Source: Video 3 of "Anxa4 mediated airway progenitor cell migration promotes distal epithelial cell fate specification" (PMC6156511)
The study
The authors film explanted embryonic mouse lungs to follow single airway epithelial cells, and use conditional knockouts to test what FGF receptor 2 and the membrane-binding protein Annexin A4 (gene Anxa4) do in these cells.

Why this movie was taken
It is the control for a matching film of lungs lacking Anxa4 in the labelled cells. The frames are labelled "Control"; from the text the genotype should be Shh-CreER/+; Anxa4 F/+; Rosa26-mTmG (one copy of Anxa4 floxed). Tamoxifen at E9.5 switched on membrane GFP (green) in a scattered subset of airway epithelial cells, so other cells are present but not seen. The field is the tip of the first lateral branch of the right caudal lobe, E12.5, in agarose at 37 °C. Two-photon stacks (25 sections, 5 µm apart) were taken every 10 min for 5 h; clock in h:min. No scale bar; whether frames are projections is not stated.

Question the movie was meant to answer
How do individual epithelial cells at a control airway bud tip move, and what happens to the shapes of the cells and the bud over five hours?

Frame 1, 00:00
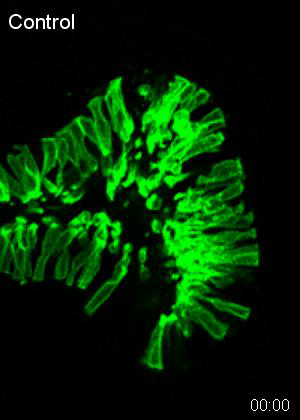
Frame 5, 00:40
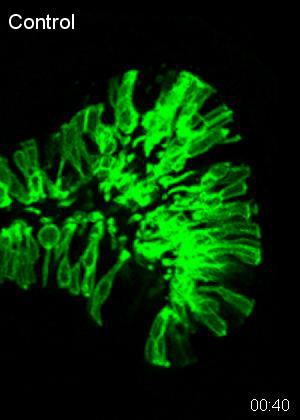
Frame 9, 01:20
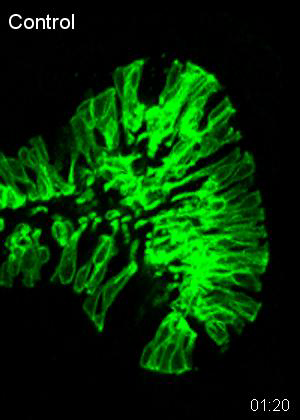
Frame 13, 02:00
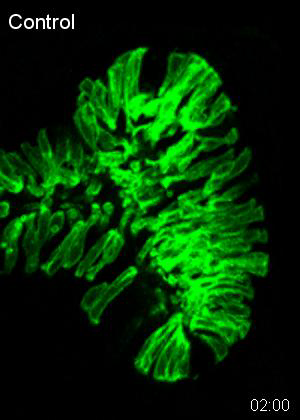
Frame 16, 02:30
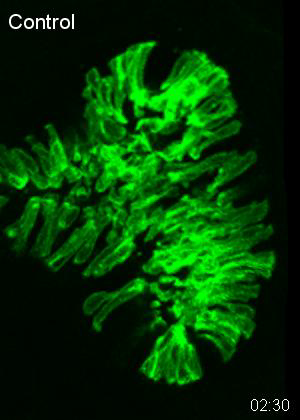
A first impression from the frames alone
A basal foot may wait on a thread for over an hour before the cell refills it. The notes describe the foot from about 02:00 and its refilling by 02:30. Looking back, a column ending at nearly the same point on the face brightens at its basal tip at 00:30-00:40. By 00:50-01:20 only a compact bright spot remains there, with a thin curved thread running inward at 01:00. A foot on a thread is visible near this place at 01:50-02:00, then swells to a bulb at 02:10 and a column by 02:30. If this is one cell, it emptied its basal side, kept a basal anchor for more than an hour and refilled it. That would be close to a full in-and-out cycle of cell contents along a fixed attachment, possibly including an unseen apical division. Continuity between 01:20 and 01:50 is inferred from position.

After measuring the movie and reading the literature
A cell's basal foot persists, then refills
In a filmed mouse lung bud, one small foot at the outer surface stayed in place for about 100 minutes, joined to a cell by a thin stalk wherever it could be resolved, and then swelled into a full-width column, most likely ordinary cell-body movement in this type of tissue.

The airway epithelium at this stage is a pseudostratified sheet: each cell reaches from lumen to outer (basal) surface, and its widest part follows the nucleus. The first reader suspected that one cell emptied its basal side, kept a foot on a thread for over an hour, and refilled it.

The deciding tests cannot be run here. There are no z-stacks, nuclei or matrix label, and frames are 10 minutes apart. Emptying before the wait was seen in 0 of 2 refilling cells, and division in 0 of 2. What remains is the waiting and the refilling.

That part is real. At the upper distal face one foot is present in 11 of 11 frames from 00:20 to 02:00, with no gap at 01:20-01:50. A stalk 3-7 pixels wide is resolved in 7 of those frames; in the other 4 it merges with neighbouring label. The foot grows from 5-7 to 12-16 pixels, is an 18-pixel bulb at 02:10 and a 16-18-pixel column at 02:20. With the figure's bar, the stalk is about 2-4 um and the column about 11 um.

Two parts need correcting. The column tip that brightens at 00:30-00:50 is another object: it stands beside the foot in frames 4-11, then fades without refilling. And in frames 1-4 the foot's process appears and reaches outward, by growth or by entering the imaged plane.

In the Fgfr2-knockout film one foot sits on a narrow stalk for about 100 minutes and then widens to 12-15 pixels. The wild-type film instead shows one process that lengthens steadily, which favours outgrowth. No clear case was found in the regions of the Anxa4-knockout film examined. One cell elsewhere in the main movie rounds near the lumen with a thread, but the thread is not resolved once daughters appear, so it does not prove a tether kept through division. A 4-pixel tissue shift next to the refilling leaves a focus change possible.

The best explanation is ordinary interkinetic-type movement of the body along a basal process, about 60%; cause, adhesion and cell-cycle phase are untested. The source paper measures displacement, speed and length and does not discuss basal feet or division geometry. The nearest opened paper describes basal tethers of dividing intestinal cells; cell width following the nucleus is known in the E12.5 lung. What is left is a directly followed wait of about 100 minutes with refilling, in two cells.

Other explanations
(1) A fresh basal process grows out and the body follows later (about 20%). For: the tip advances 12-20 px in f1-f4, more than neighbours; Video 1 has a steadily lengthening process. Against: full length is reached by f4, about 90 min before filling.
(2) Focus or z-drift: the column lies partly outside the imaged plane and tilts in at f14 (about 15%). For: 5 um sections, unstated projection, 4 px shift at f12-13, Video 2 foot also enters the plane. Against: the foot widens progressively before the bulb, neighbours stay in view, the bulb at f14 is closed and rounded.
(3) Foot A and the later column are different cells (about 5%): positions are continuous but the stalk is unresolved in 4 of 11 frames. Tip B is indeed a separate object.
(4) Debris outside the basement membrane: unlikely for foot A because of the stalk; not excluded for B, isolated at f7 and later lost.

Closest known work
Nearest opened: PMC5702049 (passages), intestinal tissue and organoids: mitotic cells stay tethered to the basement membrane by an F-actin-rich basal process with beta4-integrin, proposed to guide daughters. Same: thin basal tether with the body away from the base. Differs: gut, mitotic cells; no division is seen in the lung case.
PMC8570695 (passages): E12.5 Shh-Cre mTmG mouse lung; cell cross-section follows nuclear position and interkinetic nuclear migration. Same tissue and label; passages read do not follow one foot over time.
PMC12324399 (passages): organoid mitotic cells shrink or disappear at the basal plane and daughters reinsert. Differs: the foot here stays visible.
PMC12699178 (passages): cites luminal mitosis in ureteric bud.
Packard 2013 (PMC3926506) could not be opened; from memory one daughter keeps the basal process, an unchecked lead. Kosodo 2008 seen only in a reference list.
Left as new: a directly followed ~100 min foot and its refilling in the airway bud, in 2 cells.

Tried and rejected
Linking the bright column tip of 00:30-00:50 to the later foot: rejected, both are visible together in f4-f11. Finding a division of cell A: not resolvable. Using the stalk mitosis as proof of a kept tether: rejected, its thread is not resolved once daughters appear. Counting Video 1's process as a repeat: rejected, it lengthens steadily. Video 4: no clear case in regions examined. Repeated frames: none.

